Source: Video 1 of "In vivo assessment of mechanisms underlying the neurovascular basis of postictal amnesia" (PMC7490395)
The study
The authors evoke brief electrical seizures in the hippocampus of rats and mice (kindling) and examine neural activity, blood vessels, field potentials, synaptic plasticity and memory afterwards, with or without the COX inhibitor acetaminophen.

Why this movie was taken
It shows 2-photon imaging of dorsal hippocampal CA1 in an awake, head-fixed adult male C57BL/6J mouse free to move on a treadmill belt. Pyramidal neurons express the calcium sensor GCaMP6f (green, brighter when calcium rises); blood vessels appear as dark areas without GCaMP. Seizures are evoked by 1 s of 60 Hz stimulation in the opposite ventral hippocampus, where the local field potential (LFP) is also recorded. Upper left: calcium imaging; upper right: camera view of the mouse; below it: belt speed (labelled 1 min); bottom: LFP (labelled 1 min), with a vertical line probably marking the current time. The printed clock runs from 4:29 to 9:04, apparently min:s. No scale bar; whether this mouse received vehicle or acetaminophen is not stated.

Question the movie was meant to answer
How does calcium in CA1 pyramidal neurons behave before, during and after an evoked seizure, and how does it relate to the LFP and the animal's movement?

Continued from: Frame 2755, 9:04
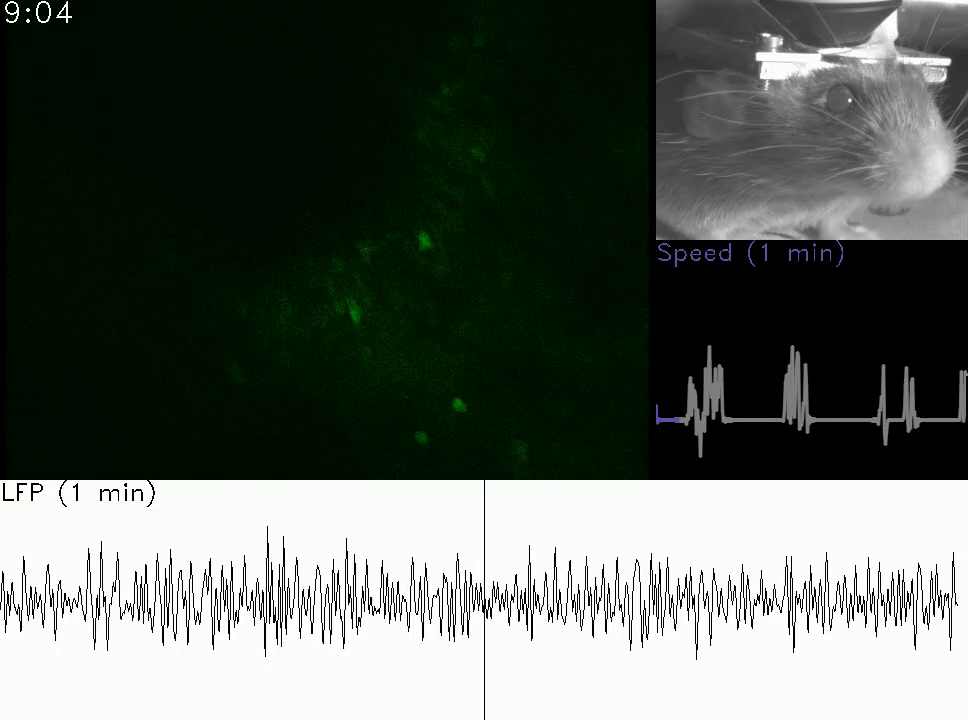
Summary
CA1 pyramidal cells normally fire sparsely under inhibitory control, and GCaMP6f reports the calcium that enters with their spikes. Before stimulation, single cells flash about every two seconds. Near 4:58 at least five cells flash briefly as the LFP deflects off scale, probably in answer to the stimulus. Ventral rhythmic discharge shows from 5:02, and CA1 is recruited from about 5:05, from one end of the layer, probably through commissural and CA3 inputs. Calcium climbs to about 5:14 while ventral discharge already wanes, then largely falls. From 5:17 to 5:23 a much larger calcium wave crosses the layer and neuropil at roughly 0.1–0.2 mm/s, most likely a spreading depolarization, although a travelling seizure front is possible. Neuropil clears over about 20–25 s, but somata hold a plateau and then release, far arm first and entry end last, between 5:45 and 6:02. The ventral LFP is nearly flat from about 5:30 and regains activity from 6:05. CA1 sinks to about half its pre-seizure brightness by 6:12 and is almost free of single-cell flashes through four long runs. Flashes resume at 8:15–8:25 and 8:36–8:49, mostly during shorter runs.

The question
The movie answers this well for one animal, with limits. Calcium is sparse before the seizure (4:29), rises about 3 s after ventral rhythm appears (5:05–5:14), surges as a wave while that discharge is small and regular (5:19), outlasts it in somata (5:44), and then falls to a prolonged quiet state (7:00). CA1 calcium therefore does not simply follow the opposite LFP. Movement is unlikely to drive the wave: a brief jerk at 5:16–5:17.5 just precedes it, but the belt is almost still as it spreads and longer movements evoke nothing similar. Long runs from 6:11 to 7:59 evoke neither a layer-wide rise nor more than isolated hints of cell firing, although single cells flashed often before stimulation, even at rest; this supports postictal suppression lasting about three minutes. One mouse, no CA1 electrode, no long pre-seizure run and an uncertain baseline limit conclusions about full recovery and treatment.

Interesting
1. The CA1 wave starts late, as ventral discharge wanes, and leaves the ventral rhythm unchanged at first. It could be a local spreading depolarization that helps silence CA1. In kainate-treated mice, hippocampal depolarizations were followed by seizure suppression (PMC8044138), but in rats dorsal hippocampal postictal depression came with or without one (PMC13607438). I am very sure of the propagation, moderately of the mechanism. DC-coupled CA1 recording with potassium imaging, with and without NMDA-receptor block, would test it.

2. Recovery runs backwards: the arm reached last by the wave releases its somatic calcium first, after about 29 s, and the entry end last, after about 37 s. This could reflect a weaker insult far from the entry, or uneven pump activity or oxygen supply. I am very sure of the order, unsure of the cause. Imaging calcium with voltage and oxygen over repeated waves from different entry points would test it.

3. CA1 brightness stays at about half its pre-seizure level to the end, even after single-cell flashes return at 8:15. Silence and dimming are therefore separable: the first is probably suppressed firing, while the second could be lower resting calcium, acidity quenching the sensor, bleaching or a small depth change. I am fairly sure of the pattern, unsure of the cause of the dimming. A calcium-independent structural label, matched runs before and after seizures, and bilateral CA1 recordings would test it.

